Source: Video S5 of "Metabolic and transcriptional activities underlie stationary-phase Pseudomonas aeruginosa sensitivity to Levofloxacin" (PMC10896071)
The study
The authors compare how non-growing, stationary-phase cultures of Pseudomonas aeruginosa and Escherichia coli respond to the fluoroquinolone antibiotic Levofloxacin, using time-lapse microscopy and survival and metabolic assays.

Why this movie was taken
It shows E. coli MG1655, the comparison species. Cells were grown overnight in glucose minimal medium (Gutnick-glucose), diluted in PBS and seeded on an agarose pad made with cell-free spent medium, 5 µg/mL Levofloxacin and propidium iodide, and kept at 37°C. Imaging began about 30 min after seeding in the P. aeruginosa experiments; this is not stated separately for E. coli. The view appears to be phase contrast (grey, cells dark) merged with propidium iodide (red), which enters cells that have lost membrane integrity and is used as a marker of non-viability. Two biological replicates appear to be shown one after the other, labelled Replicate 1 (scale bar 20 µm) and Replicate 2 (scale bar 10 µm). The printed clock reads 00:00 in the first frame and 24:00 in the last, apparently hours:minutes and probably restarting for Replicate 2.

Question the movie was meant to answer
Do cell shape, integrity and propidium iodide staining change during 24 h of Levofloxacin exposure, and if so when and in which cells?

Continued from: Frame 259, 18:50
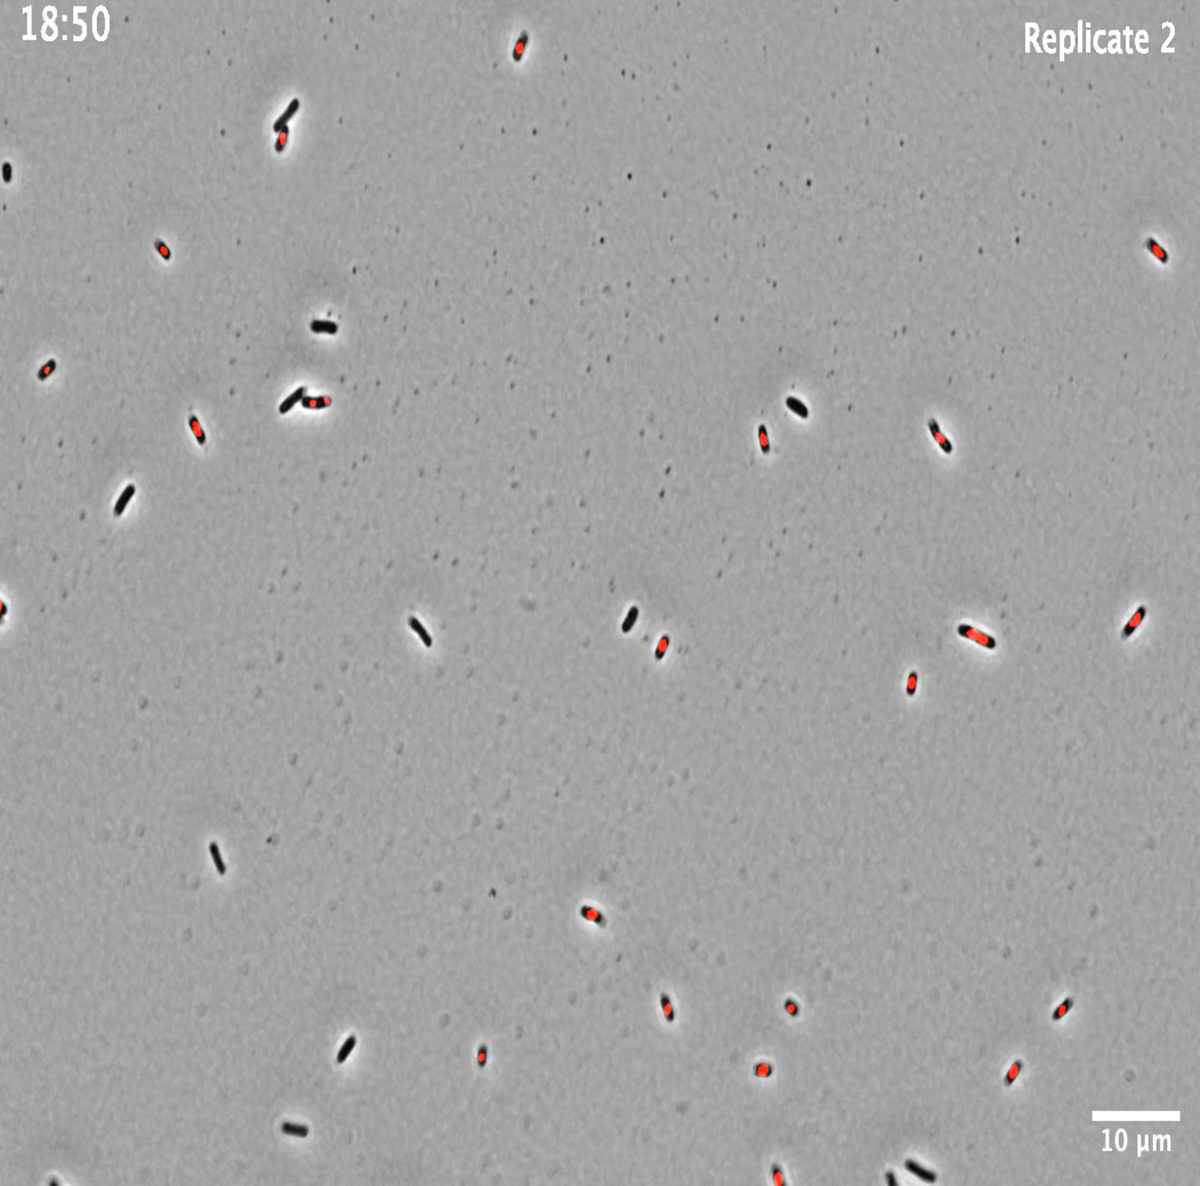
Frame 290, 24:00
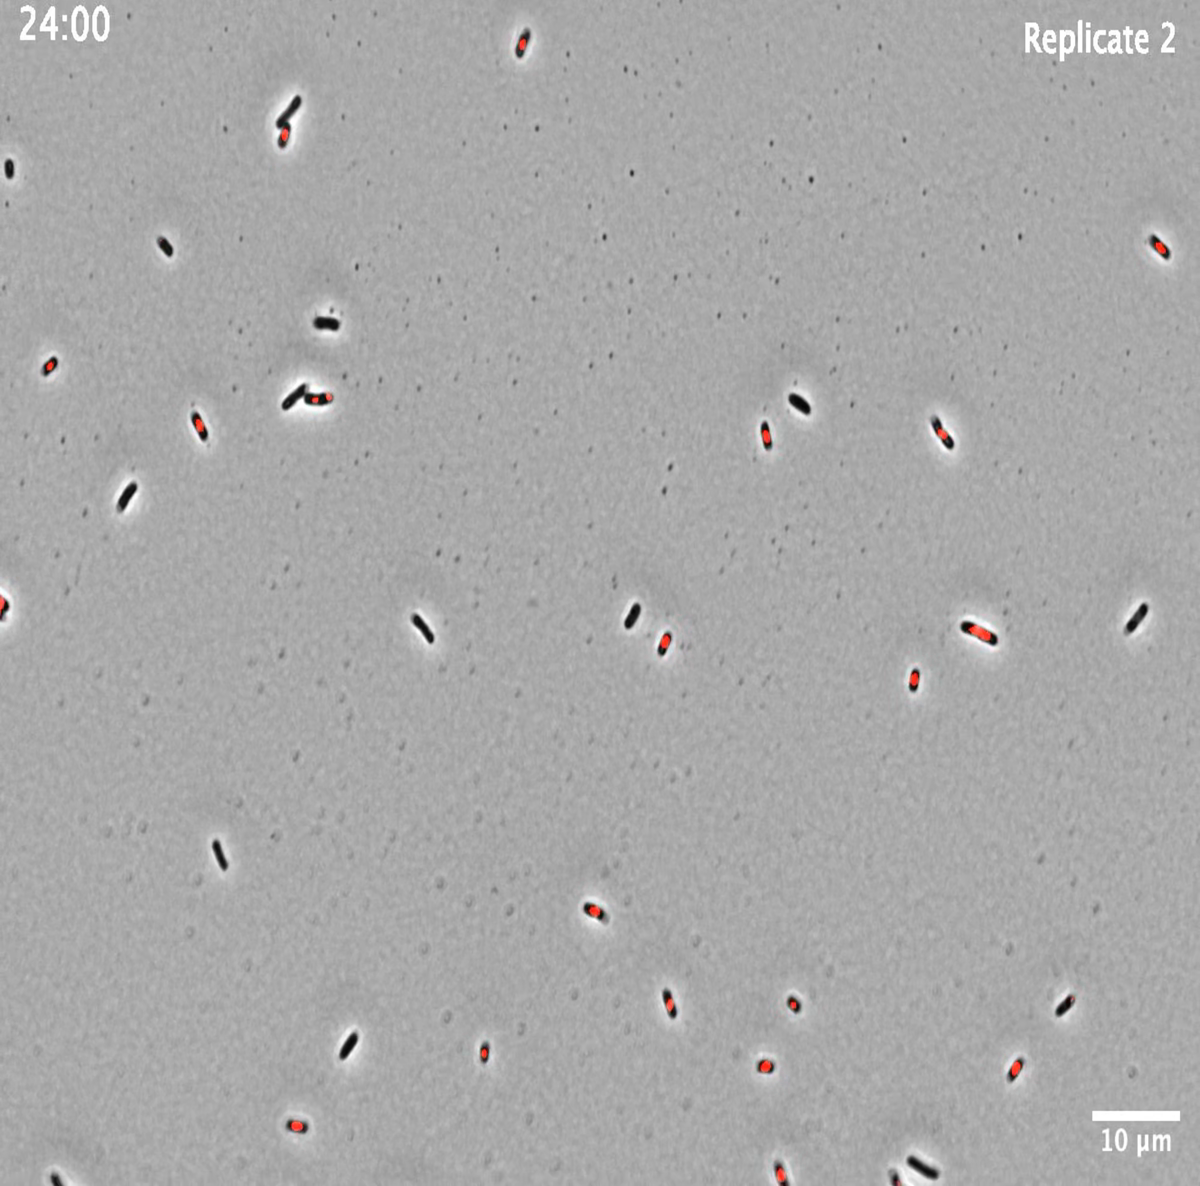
Dye loss now outpaces new membrane failure: three stained E. coli lose visible propidium iodide, while only one clearly gains it. A rod near the right edge drops from bright at 19:40 to dye-free by about 20:20, a small upper-left rod fades sharply around 22:00-22:20, and a lower-right rod fades more gradually until about 23:20; both of these still flicker with traces. All stay rod-shaped and none empties, but the central zone of the first, where the dye had been, is paler than before it stained. Neighbours keep their signal, which argues against general bleaching.

Breaches in this culture are therefore not all lasting. In the first rod, the paler centre favours loss or dispersal of nucleoid material, such as breakdown of the drug-cut chromosome. In the other two, membranes may instead have resealed and let dye out, and a display cutoff could make fading look abrupt. Clearing does not prove recovery.

The new failure, at lower left by 20:20, is in the rod that had been growing paler for hours without an abrupt polar withdrawal, so slow loss of contents may be a second route to the same end. Both touching pairs remain split, and roughly 15 rods exclude dye at 24 h, though their ability to regrow is untested.

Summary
Starved E. coli first lengthen a little, then fail one cell at a time. In many, the dark cytoplasm suddenly draws back from one pole, leaving a pale cap inside an intact rod outline. Propidium iodide enters half an hour to about ten hours later, usually as a central patch, probably on the nucleoid. In growing E. coli, fluoroquinolones cause a similar plasmolysis through membrane damage and loss of turgor (PMC8055701). Levofloxacin traps gyrase and topoisomerase IV on cut DNA, so damage probably spreads from chromosome to membrane, although no drug-free control is shown.

In Replicate 1, a handful of cells hold dye at the start, failures accumulate to about 12 h, and the stained number then stays almost level. In Replicate 2 none is stained at first. Five of about 30 are stained by 7:10, roughly 20 of 35 by 13:00, nearly all the new ones between 7:20 and 12 h, and few afterwards. None becomes a long filament, swells or bursts. Some cells later lose dye, and many still exclude it at 24 h.

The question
The outer shape barely changes: many rods lengthen by a tenth or more within hours, and outlines stay rod-shaped to 24 h. Inside, the cytoplasm of many cells shrinks from a pole, mostly at 1-5 h. Membrane integrity changes in scattered single cells, with lasting staining from 1-3 h and widespread by 12-13 h. Neither length nor contact predicts which cells stain, but a lasting polar withdrawal largely does.

The movie answers clearly on shape and staining, but only partly on death, because dye can be lost and intact cells may not regrow. It cannot assign the cause to Levofloxacin. The best evidence is 00:00 against 12:20 in Replicate 1, and 05:50, 13:00 and 24:00 in Replicate 2.

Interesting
1. Polar withdrawal precedes the dye in at least a dozen stained cells of each replicate, while three rods in Replicate 2 refill the pole and never stain. In growing cells this condensation seemed irreversible (PMC8055701). The order is fairly certain; the cause, probably a small leak and lost turgor, is not. Membrane-potential and potassium dyes, with cytoplasmic and periplasmic markers and a drug-free pad, would test it.

2. Some stained rods clear their dye, three of them after 18:50 in Replicate 2. Membranes may reseal, or DNA may be degraded; one cleared rod has a paler centre, which favours DNA loss there. A Replicate 1 rod refilled its pole and cleared, which favours resealing. A second DNA label and drug washout on fresh medium would separate these.

3. Both touching pairs in Replicate 2 end with one breached and one intact member. If they are sisters, inherited state alone does not set fate. Chromosome number may matter, since stationary-phase E. coli with two chromosomes yield more fluoroquinolone persisters (PMC11077951). Two pairs are weak evidence; tracking lineages before starvation, with a double-strand-break reporter, would test it.

